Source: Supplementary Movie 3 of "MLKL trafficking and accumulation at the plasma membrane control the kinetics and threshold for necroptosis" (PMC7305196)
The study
The authors treat human cell lines with TNF, a Smac mimetic and the caspase inhibitor IDN-6556 (together TSI) to induce necroptosis, and follow MLKL and the state of the plasma membrane in single cells.

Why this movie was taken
It shows live TSI-treated cells by lattice light-sheet microscopy. The supplement lists two HT29 cells (human colorectal cancer, epithelial) and one U937 cell (human monocytic), apparently in successive segments; the opening card announces an HT29 cell in 3-dimensional view. Magenta: mTagRFP-Membrane-1, a plasma membrane tag. Yellow: Annexin V, which binds phosphatidylserine exposed on the cell surface (membrane damage). Cyan: TO-PRO-3, a dye whose uptake reports loss of membrane integrity (cell death). Methods: one volume (100 × 72 × 20 µm) every 2 min. A clock and scale bar are printed but are hard to read; many frames are repeats, and views may be rotated.

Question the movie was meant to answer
Where and when does Annexin V label each cell, how does the cell's shape and surface change, and when does TO-PRO-3 enter?

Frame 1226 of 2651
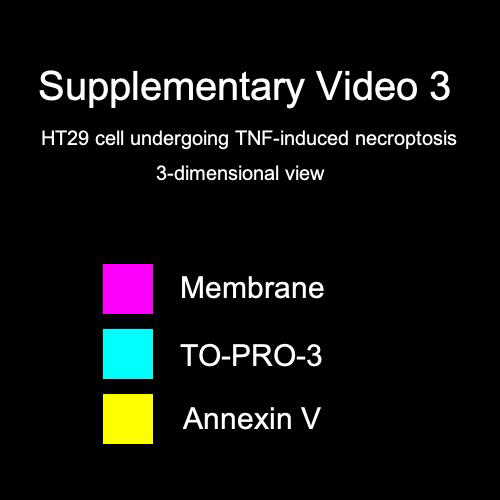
An HT29 colorectal epithelial cell is about to be followed through necroptosis, but this frame is only a title card, so the cell's starting state cannot yet be read. From other work, TNF binding to TNFR1 normally favours survival signalling. The Smac mimetic removes cIAPs, which pushes RIPK1 toward a death complex, and IDN-6556 blocks caspase-8, which would otherwise drive apoptosis and cleave RIPK1 and RIPK3. RIPK3 is then free to phosphorylate MLKL, which oligomerises, moves to the plasma membrane and compromises it.

The card names three reporters of that last step. The membrane tag outlines the cell's shape and surface. Annexin V binds phosphatidylserine, which healthy cells keep on the inner leaflet, so early labelling would mean lipid asymmetry is lost locally or globally. TO-PRO-3 is kept out by an intact membrane and brightens on nucleic acids, so a stained nucleus would mark permeabilisation. The order matters: Annexin V before TO-PRO-3 would suggest phosphatidylserine exposure on a still-sealed cell, whereas simultaneous signals could simply mean Annexin V reached the inner leaflet through breaks. MLKL itself is not among the reporters, so its action will have to be inferred, and events faster than the two-minute sampling may appear simultaneous.

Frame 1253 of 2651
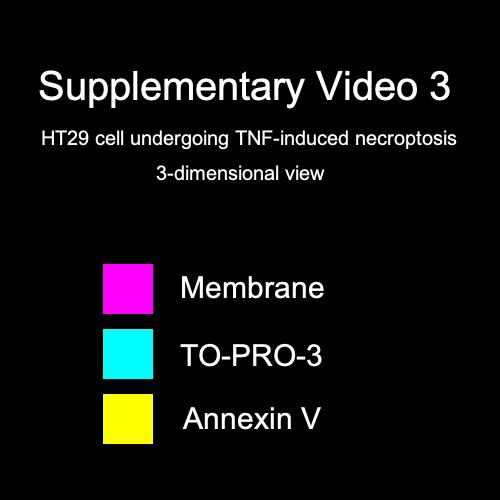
The HT29 cell has not yet come into view: the same title card is still showing, so this interval says nothing about its membrane, its phosphatidylserine or its permeability. Nor does the unchanged card represent a quiet phase of necroptosis, because no biological time can be read from it. How far the cell has moved from RIPK3 activation toward MLKL-driven membrane damage therefore remains unknown, and the first volume will have to serve as the baseline. A cell with a continuous membrane-tag outline and neither Annexin V nor TO-PRO-3 would be one whose surface is still sealed and asymmetric, although MLKL could already be phosphorylated by then without any of these reporters showing it.

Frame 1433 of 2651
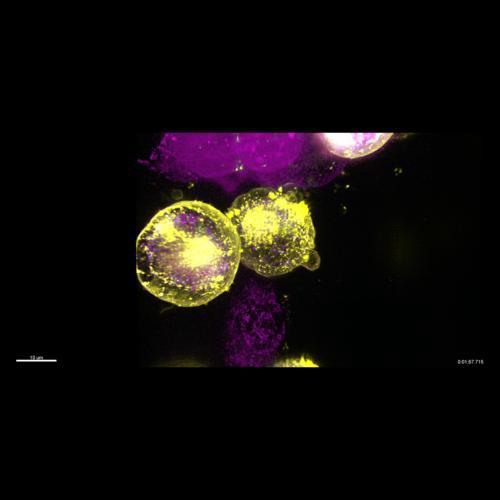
The HT29 cells pass from a sealed, phosphatidylserine-negative surface to extensive Annexin V labelling, each on its own schedule. They begin with continuous membrane-tag outlines, close contacts and, on one compact cell, fine filopodia. Annexin V marks an upper neighbour, next the compact cell. The two broad attached cells follow: as puncta appear along their free edges they pull in from their contacts and become the two rounded cells, which carry dense patches, scattered puncta and thin trailing strands. By the clock of the flat view of the larger cell, this takes it from about 170 to 220 min.

Phosphatidylserine exposure thus starts at discrete sites, probably where MLKL disturbs the bilayer, perhaps with calcium-activated scrambling, while adhesion and cortical support are being lost. The larger cell then broadens and acquires a smooth, Annexin V-positive rim, as expected if water follows ions in. Its partner raises several clear blebs that change position within a few frames, where membrane has probably detached from cortical actin, and a loose cluster of vesicles lies nearby.

No distinct TO-PRO-3-stained nucleus is visible, which favours exposure before overt permeabilisation. The whitest areas can be membrane tag overlapping Annexin V, so they do not prove dye entry.

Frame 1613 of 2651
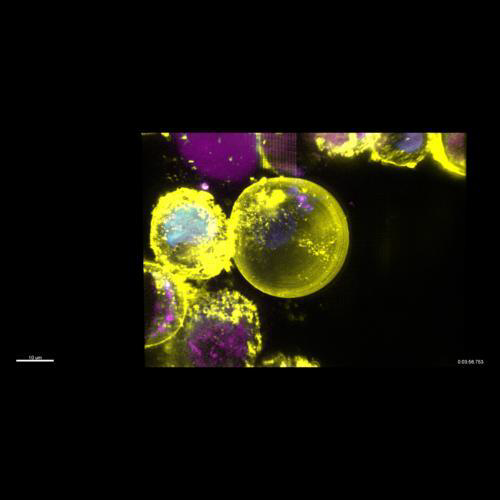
The two Annexin V-positive HT29 cells now lose their barrier in turn, supporting phosphatidylserine exposure before permeabilisation. The larger cell first swells by nearly a fifth in diameter, from about 22 to 26 µm in its flat view, which is more than half again its volume if it stays round. TO-PRO-3 then abruptly fills its nucleus, between 320 and 330 min on that clock, while its body shrinks and its smooth rim turns rough and thick. Rupture probably released the osmotic pressure and let Annexin V reach the inner leaflet too, so this later brightening need not mean more scrambling.

Its partner's small blebs are taken back as it becomes a smooth sphere. A new, broader bulge then rises and merges as the whole cell balloons to roughly 25–30 µm across, with smooth Annexin V labelling between scattered patches. Water entry has probably pulled surface folds flat and detached membrane from cortex. Swelling then plateaus and its nucleus takes up TO-PRO-3 only faintly, suggesting a slow or limited leak without collapse; permeabilisation is thus not all-or-none.

Below them, a tag-positive neighbour gains vesicle-like Annexin V puncta at its edge without a stained nucleus, again suggesting local onset, perhaps by shedding of damaged membrane.

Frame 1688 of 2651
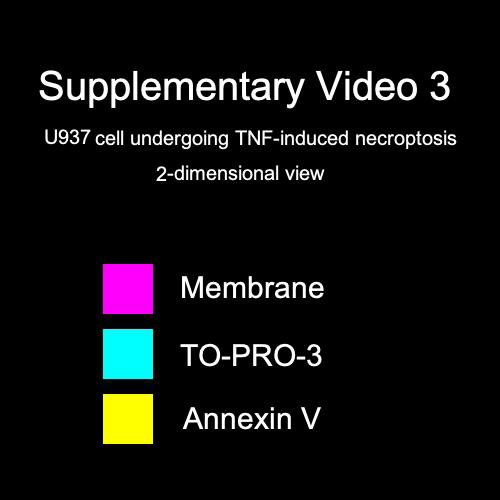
The tag-positive HT29 neighbour below the dead cell goes from punctate Annexin V labelling to swelling. Its free edge moves outward by several micrometres, and a smooth, nearly continuous Annexin V rim forms around the remaining puncta. Water entry has probably unfolded surface membrane that now exposes phosphatidylserine more widely. Its nucleus shows no distinct TO-PRO-3, so this cell repeats the order of puncta, then a swollen Annexin V-positive rim, before detectable dye entry. Whether it later ruptures was not recorded.

The ballooned cell keeps its size and faint nuclear stain, which strengthens the case for a limited leak near osmotic balance, while the collapsed cell stays rough and brightly stained. A neighbour above remains strongly tag-positive with little Annexin V, so commitment is still asynchronous.

The HT29 sequence then ends. The card introduces a U937 monocytic cell, a test of whether this order holds outside an epithelial line, but reveals nothing yet about its state.

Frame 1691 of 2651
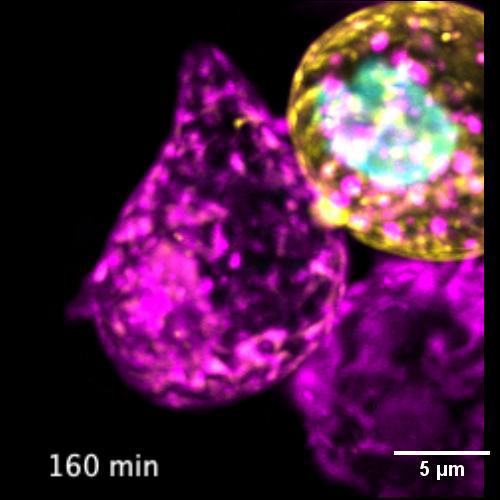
The U937 monocytic cells are already out of step when this segment opens at 160 min, so it supplies a baseline rather than a transition. The pear-shaped cell still holds a tapered process and a folded, ruffled surface rich in membrane tag, and its nucleus excludes TO-PRO-3. Annexin V already labels its folds weakly over most of the surface, slightly more at the broad end, with one brighter spot near the taper; the ruffled neighbour has almost none. Its cortex therefore still shapes it and its barrier holds while general phosphatidylserine exposure is probably beginning. The brighter spot could be a local site or debris from the dying cell beside it.

That other neighbour has already lost its barrier: TO-PRO-3 fills its nucleus and Annexin V covers a smooth, rounded surface, with a bright bleb or vesicle where the two cells touch. Tag-positive round bodies inside are probably endosomes or other internal membranes. It stays round despite strong staining, so dye entry need not bring the collapse seen in one HT29 cell. Its order of events was missed; the pear-shaped cell can test it.

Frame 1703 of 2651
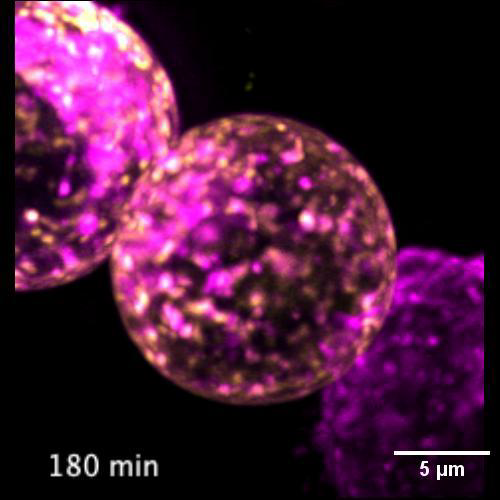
The pear-shaped U937 cell loses its polarity and its lipid asymmetry while its barrier to TO-PRO-3 still holds, which extends the HT29 order to a monocytic cell. By 170 min the tapered process is gone and the cell is a rounded body about 13 by 15 µm, with ridges and folds still standing on its surface. By 180 min it is a nearly smooth sphere about 15 µm across and most long ridges have given way to short patches and puncta. Water entry has probably used up folded membrane reserve as cortical actin lost its hold, though rounding itself needs no volume gain.

The weak Annexin V labelling of the folds strengthens two- to threefold relative to membrane tag by 170 min, then spreads into a thin continuous rim. Ridges stack membrane and exaggerate local signal, so phosphatidylserine exposure may already be general. No nucleus takes up TO-PRO-3 in this cell; in other work, necroptotic U937 cells also bind Annexin V before propidium iodide enters [PMC5501695]. A touching cell is also Annexin V-positive, while the ruffled neighbour remains largely unlabelled.

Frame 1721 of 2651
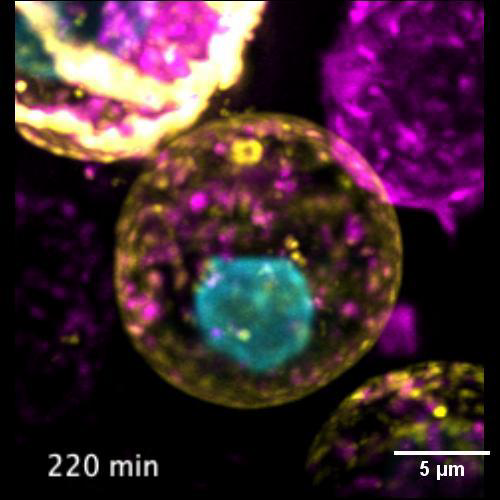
The central U937 cell's barrier now fails gradually, 20 to 40 min after Annexin V had spread over its surface, completing in this line the order seen in HT29. It first swells slightly, to about 16 µm by 190 min, with its nucleus still dark. TO-PRO-3 stains the nucleus faintly by 200 min and builds through 220 min, while the cell stays round and returns to about 15 µm. That suggests small or resealing lesions that let dye in and osmotic pressure out, not one large tear. The nucleus becomes smaller and more angular, perhaps through ion-driven chromatin compaction. A growing Annexin V-positive ring may be internal membrane reached through the leak, or a surface vesicle.

The upper neighbour fails abruptly: smooth-rimmed at 210 min, by 220 min it has a ragged edge, thick Annexin V bands and TO-PRO-3 inside, probably after rupture exposed inner-leaflet and internal phosphatidylserine. Ruffled, tag-positive neighbours stay Annexin V-negative, so dying cells do not immediately trigger them.

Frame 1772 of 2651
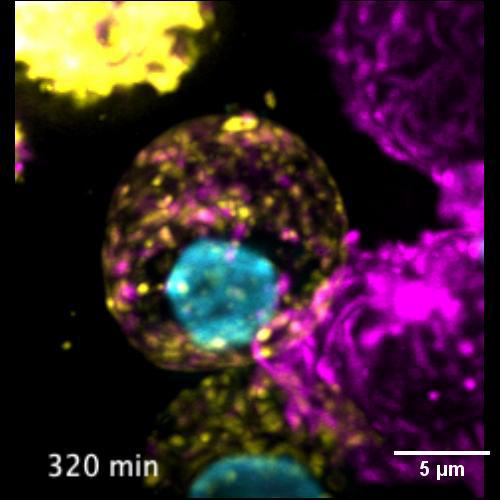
The central U937 cell is now a leaky remnant that deflates slowly and keeps its shape instead of bursting. It shrinks from about 15 to 13 µm across between 220 and 320 min, steadily and with most of the loss early, while TO-PRO-3 brightens in a nucleus of nearly constant size. Solutes and water probably escape through small persistent lesions. Annexin V puncta multiply over and apparently within the cell, fitting probe access to internal membranes as well as shed or crumpled surface. The Annexin V ring now lies flattened at the rim, which favours a surface-associated vesicle.

The upper neighbour, by contrast, becomes a ragged mass with intense Annexin V labelling, so both modes of failure occur in one population. Another round Annexin V-positive cell has a stained nucleus by 290 min, though movement blurs its history.

Ruffled cells come and go, still largely Annexin V-negative. By 320 min one presses folds against the remnant, perhaps probing it; no engulfment is visible.

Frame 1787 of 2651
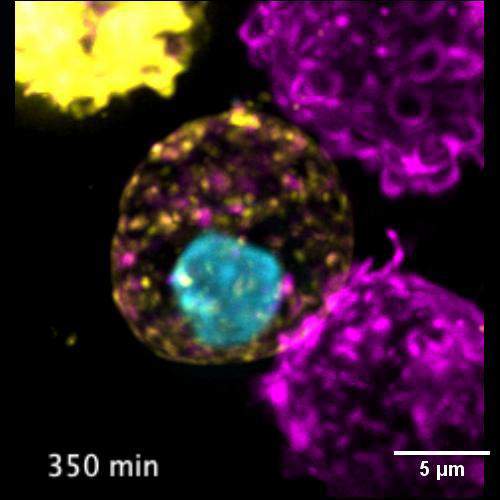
The central U937 remnant has almost stopped deflating. It holds at about 12.5 µm across from 320 to 350 min, its nucleus stays small and TO-PRO-3-stained, and the tag-rich spots beside the nucleus barely shift. This suggests that the osmotic gradient is largely spent and active transport has ceased, leaving a porous shell probably propped up by residual cytoskeleton and crosslinked protein. The ragged upper cell also barely changes, so both modes of failure end in stable remnants.

The ruffled cells remain the active ones. One extends short processes by 340 min, and by 350 min a ruffled cell touches the remnant and carries a bent projection of about 2.5 µm, while its upper neighbour raises looped folds, possibly macropinocytic ruffles. Both stay largely Annexin V-negative with no stained nucleus, so contact with corpses has not visibly triggered their death. The earlier contact was lost by 340 min, which favours transient touching over engulfment, although these loosely attached cells may be exchanging places.

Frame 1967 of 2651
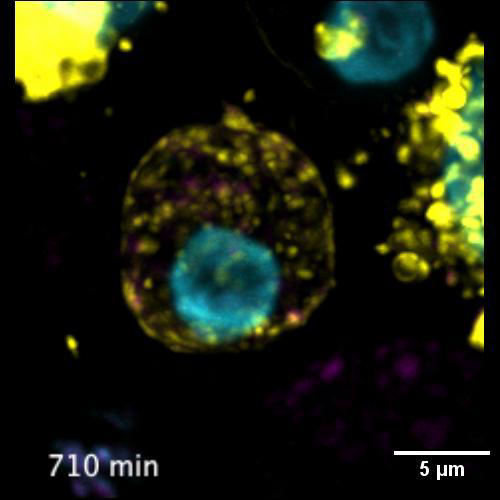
The central U937 remnant keeps losing volume for hours after permeabilising, so the plateau I read at 350 min was only a slowing. It contracts from about 12.5 to 11 µm across by 710 min and its outline becomes flatter-sided, while the nucleus stays near 5.8 µm. Soluble cytoplasm is probably still leaking out as the cytoskeletal scaffold decays. TO-PRO-3 becomes stronger at the nuclear edge than in the interior, perhaps because chromatin is redistributing or degrading. The membrane tag fades, through bleaching or loss of the protein, leaving Annexin V puncta more prominent.

The ruffled neighbours are last seen at the remnant at 360 min; only brief tag-rich visitors come later. At 370 min a TO-PRO-3-stained nucleus lies nearby with almost no membrane tag or Annexin V around it, so at least one dead cell has probably lost its envelope of plasma membrane. From 380 to 410 min corpses show TO-PRO-3 spreading diffusely beyond the nuclear outline, perhaps as nucleic acid escapes. No transition was captured, so these may have drifted in. From 420 min a stained cell beside the remnant carries clustered Annexin V-positive vesicles, some hollow and nearly 2 µm wide, consistent with shed membrane. The cluster loosens but persists, with no visible clearance.

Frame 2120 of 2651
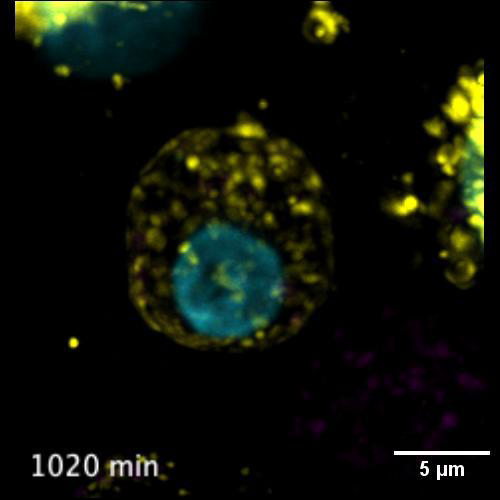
The central U937 remnant is now close to a mechanical endpoint. It narrows only from about 11.2 to 10.8 µm across over five hours, and its nucleus stays near 5.7 µm, so most soluble cytoplasm has probably already escaped and what remains is held by insoluble scaffold. TO-PRO-3 dims and evens out across the nucleus, so the stronger edge staining I noted at 710 min was not the start of progressive chromatin loss; dye redistribution or slow chromatin relaxation could explain it. Membrane tag almost disappears, while Annexin V puncta become fewer and coarser, perhaps as internal membranes vesiculate and merge. Some lie over the nucleus, possibly in folds of its envelope.

The vesicle-bearing corpse beside it thins at its edge, with loose Annexin V-positive clumps nearby, consistent with fragments detaching. The stained cell above turns and is gone by 1020 min, probably by drifting. A streak touching the remnant at 760 min leaves it unchanged, and no engulfment is visible.

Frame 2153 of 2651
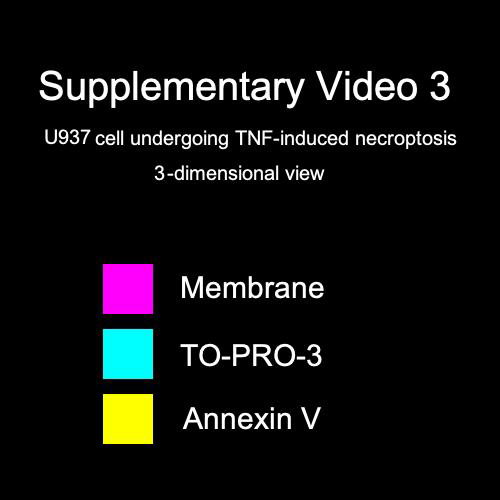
The U937 remnant's record ends at 1020 min, still a porous, round body with a TO-PRO-3-stained nucleus and Annexin V-positive vesicles, so its eventual breakdown or clearance was not captured. The new card announces a U937 cell in three dimensions and shows no biology yet. Because the supplement lists only one U937 cell, this is probably the same death rendered again, and it should not count as an independent repeat of the order seen here: phosphatidylserine exposure and rounding, then slow dye entry.

A whole-cell view could still settle what the flat view left open. It may show whether Annexin V begins at one pole, such as the spot near the taper, or along all the folds at once, and whether the folds flatten uniformly as the cell rounds. It may also show whether the Annexin V ring and later puncta are surface vesicles or internal membrane reached through the leak.

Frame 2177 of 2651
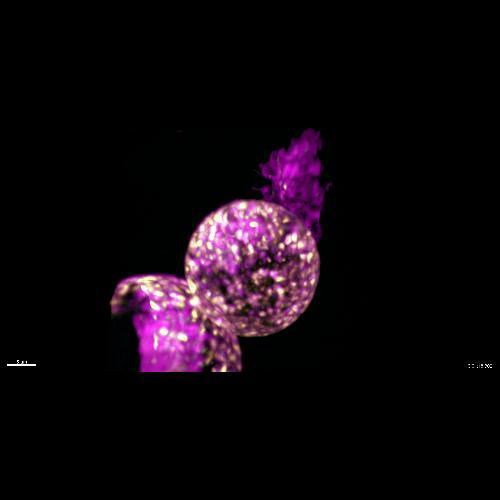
The whole-cell view shows the U937 cell exposing phosphatidylserine at many surface sites as it rounds, rather than in a wave from one pole. While it is still pear-shaped, only a few Annexin V spots are visible, mostly toward the broad end, so the spot I noted near the taper was probably not the origin. After the process retracts, Annexin V appears broadly and then strengthens across the sphere.

The membrane-tag folds meanwhile break up into short patches and puncta, many of them Annexin V-positive, with a smooth rim between. Loss of cortical support and water entry could flatten the folds, leaving ridge remnants or vesicles budding off. In other necroptotic cells ESCRT-III sheds such damaged membrane, but these puncta are not shown leaving. Changing zoom prevents a reliable reading of swelling.

No nuclear TO-PRO-3 appears in this cell, again placing exposure before detectable permeabilisation. A touching cell is also Annexin V-positive, while the ruffled neighbour stays almost unlabelled, so susceptibility or timing differs cell by cell.

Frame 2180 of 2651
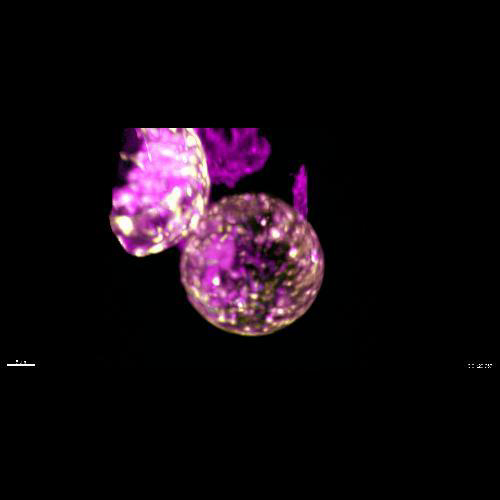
The rounded U937 cell is probably still taking up water and spending its last folded membrane as it swells. Measured against the printed scale bar, it is roughly 10% wider, which agrees with the slight swelling in the flat view, although its size remains approximate in a rotated perspective. A lipid bilayer stretches only a few percent before it tears, so such growth would have to draw on surface folds. The dense, elongated patches have indeed thinned to smaller, sparser puncta on a smoother Annexin V-positive surface. This favours flattening of ridges, although shedding or a different viewing side could contribute.

With the surface less crowded, a tag-rich mass shows near one side, possibly internal membrane. No TO-PRO-3-stained nucleus is evident, so the barrier probably still holds.

The touching cell now carries coarser, brighter Annexin V patches, but dye entry cannot be confirmed there. The ruffled neighbours stay essentially Annexin V-negative, so death remains asynchronous.

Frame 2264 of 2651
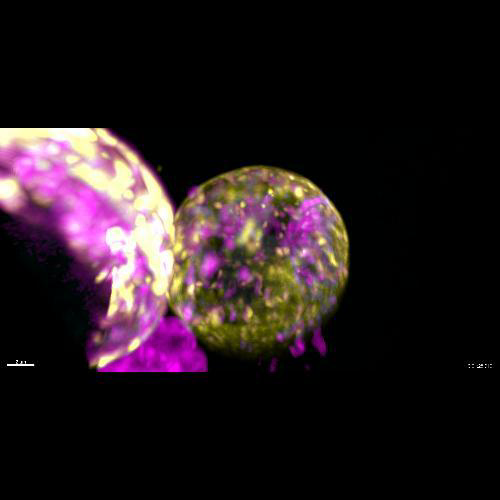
The rounded U937 cell now exposes phosphatidylserine over nearly its whole surface. Early in this interval its rim changes from mixed membrane tag and Annexin V to mainly Annexin V, and the label then stays continuous from every side the turning view shows. Nearby ruffled cells keep strong tag, so general dimming is unlikely. Annexin V has probably gone on accumulating while swelling spread the tagged membrane thinner, though perspective prevents a size measurement. Afterwards the puncta keep their arrangement, so most later change is viewpoint, not biology.

A small tuft, Annexin V-positive at its base with a tag-rich tip, stands on the surface. As the view turns it swings from the rim onto the near face and appears there as a compact Annexin V patch, so it is an attached bleb or vesicle that is not released. Tag-rich bodies inside are probably internal membranes. A faint TO-PRO-3-like tint appears within the cell without a distinct nucleus, so it may mark the first leak but does not establish it.

The touching cell has dense Annexin V patches; its crescent shape reflects the volume edge, not collapse. The curled, ruffled neighbours remain Annexin V-negative.

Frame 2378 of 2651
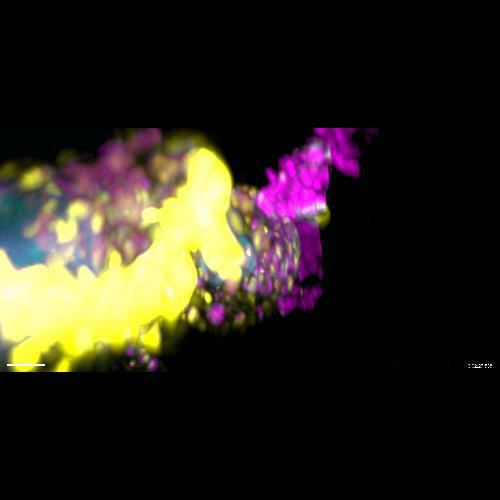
The central U937 cell now permeabilises gradually: TO-PRO-3 is faint in its nucleus at first, then clearly outlines it, while the cell stays round. The earlier tint was therefore probably the first leak. The smooth Annexin V rim later becomes granular and the cell appears smaller, consistent with deflation through small lesions and crumpling of slack membrane, though changing zoom limits measurement.

The surface tuft, now seen face-on over the nucleus, proves to be a hollow Annexin V-positive body and brightens at about the time dye enters. It is therefore most likely a swollen bleb or vesicle whose membrane exposes more phosphatidylserine, or whose inner leaflet Annexin V has now reached. A second bright body appears nearby; its depth is unresolved.

The touching neighbour fails abruptly just afterwards. Its patchy surface becomes thick, ragged Annexin V bands, and TO-PRO-3 is later visible inside, as expected if rupture exposes inner-leaflet and internal phosphatidylserine. This sequence matches the flat view, supporting one event rendered twice. Tag-rich cells touching both corpses remain largely Annexin V-negative, so contact does not promptly trigger their death.

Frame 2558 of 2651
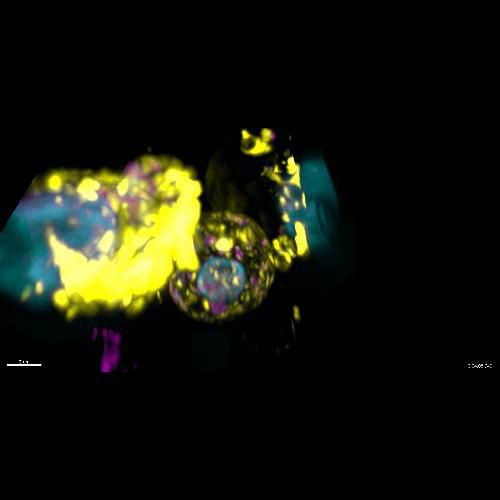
The central U937 cell has become a stable, porous remnant. Its body shrinks only modestly against the scale bar and stays round, while Annexin V settles into coarse puncta around a compact, TO-PRO-3-stained nucleus. Solutes are probably still leaking through small lesions while residual cytoskeleton holds the shape. The bright Annexin V body over the nucleus separates from it late in the interval, as the view turns, so it lies outside the nucleus, as expected for the surface vesicle.

The ruptured neighbour keeps its thick Annexin V bands while TO-PRO-3 becomes broad and clear within it. Small Annexin V-positive particles lie between the corpses, perhaps shed membrane.

The tag-rich cell touching the remnant is replaced at that side by a TO-PRO-3-stained body with almost no membrane tag or Annexin V around it, then by a larger diffusely stained one. These look like a stripped nucleus and a corpse leaking nucleic acid, so they more likely drifted in than formed from the intact cell just before; no transition is visible. A speckled Annexin V-positive cell appears only briefly, and clustered Annexin V-positive vesicles, some hollow, then accumulate at the stained body. Cells and corpses do exchange places, and no engulfment is visible.

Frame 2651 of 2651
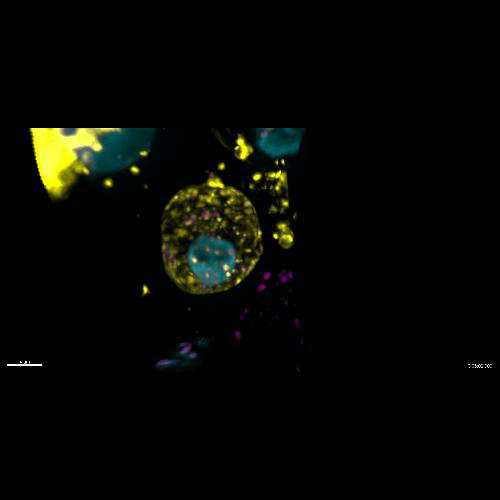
The central U937 cell ends as a stable, porous shell: it stays round with a TO-PRO-3-stained nucleus and shows no clear further collapse, so osmotic pressure is probably largely spent. As the view turns, the bright Annexin V body once over the nucleus reaches the rim and then protrudes beyond it, as expected for a surface-attached bleb or vesicle. The many finer puncta within the outline probably include internal membranes reached through the leak. TO-PRO-3 is patchy across the nucleus, perhaps from uneven chromatin density.

The ruptured neighbour keeps its thick Annexin V bands until the volume edge cuts through it; its apparent shrinkage is not breakdown. Small Annexin V-positive particles persist nearby, consistent with shed fragments. Tag-rich, largely Annexin V-negative bodies pass by briefly. Most are only a few micrometres wide, so they are probably cell fragments or edges of cells cut by the volume, and one touches the remnant; a larger one trails a long process and may be a living cell. None visibly engulfs the remnant.

The record thus closes with phosphatidylserine exposure before detectable dye entry, followed by slow leakage in one cell and abrupt failure in its neighbour, without clearance.

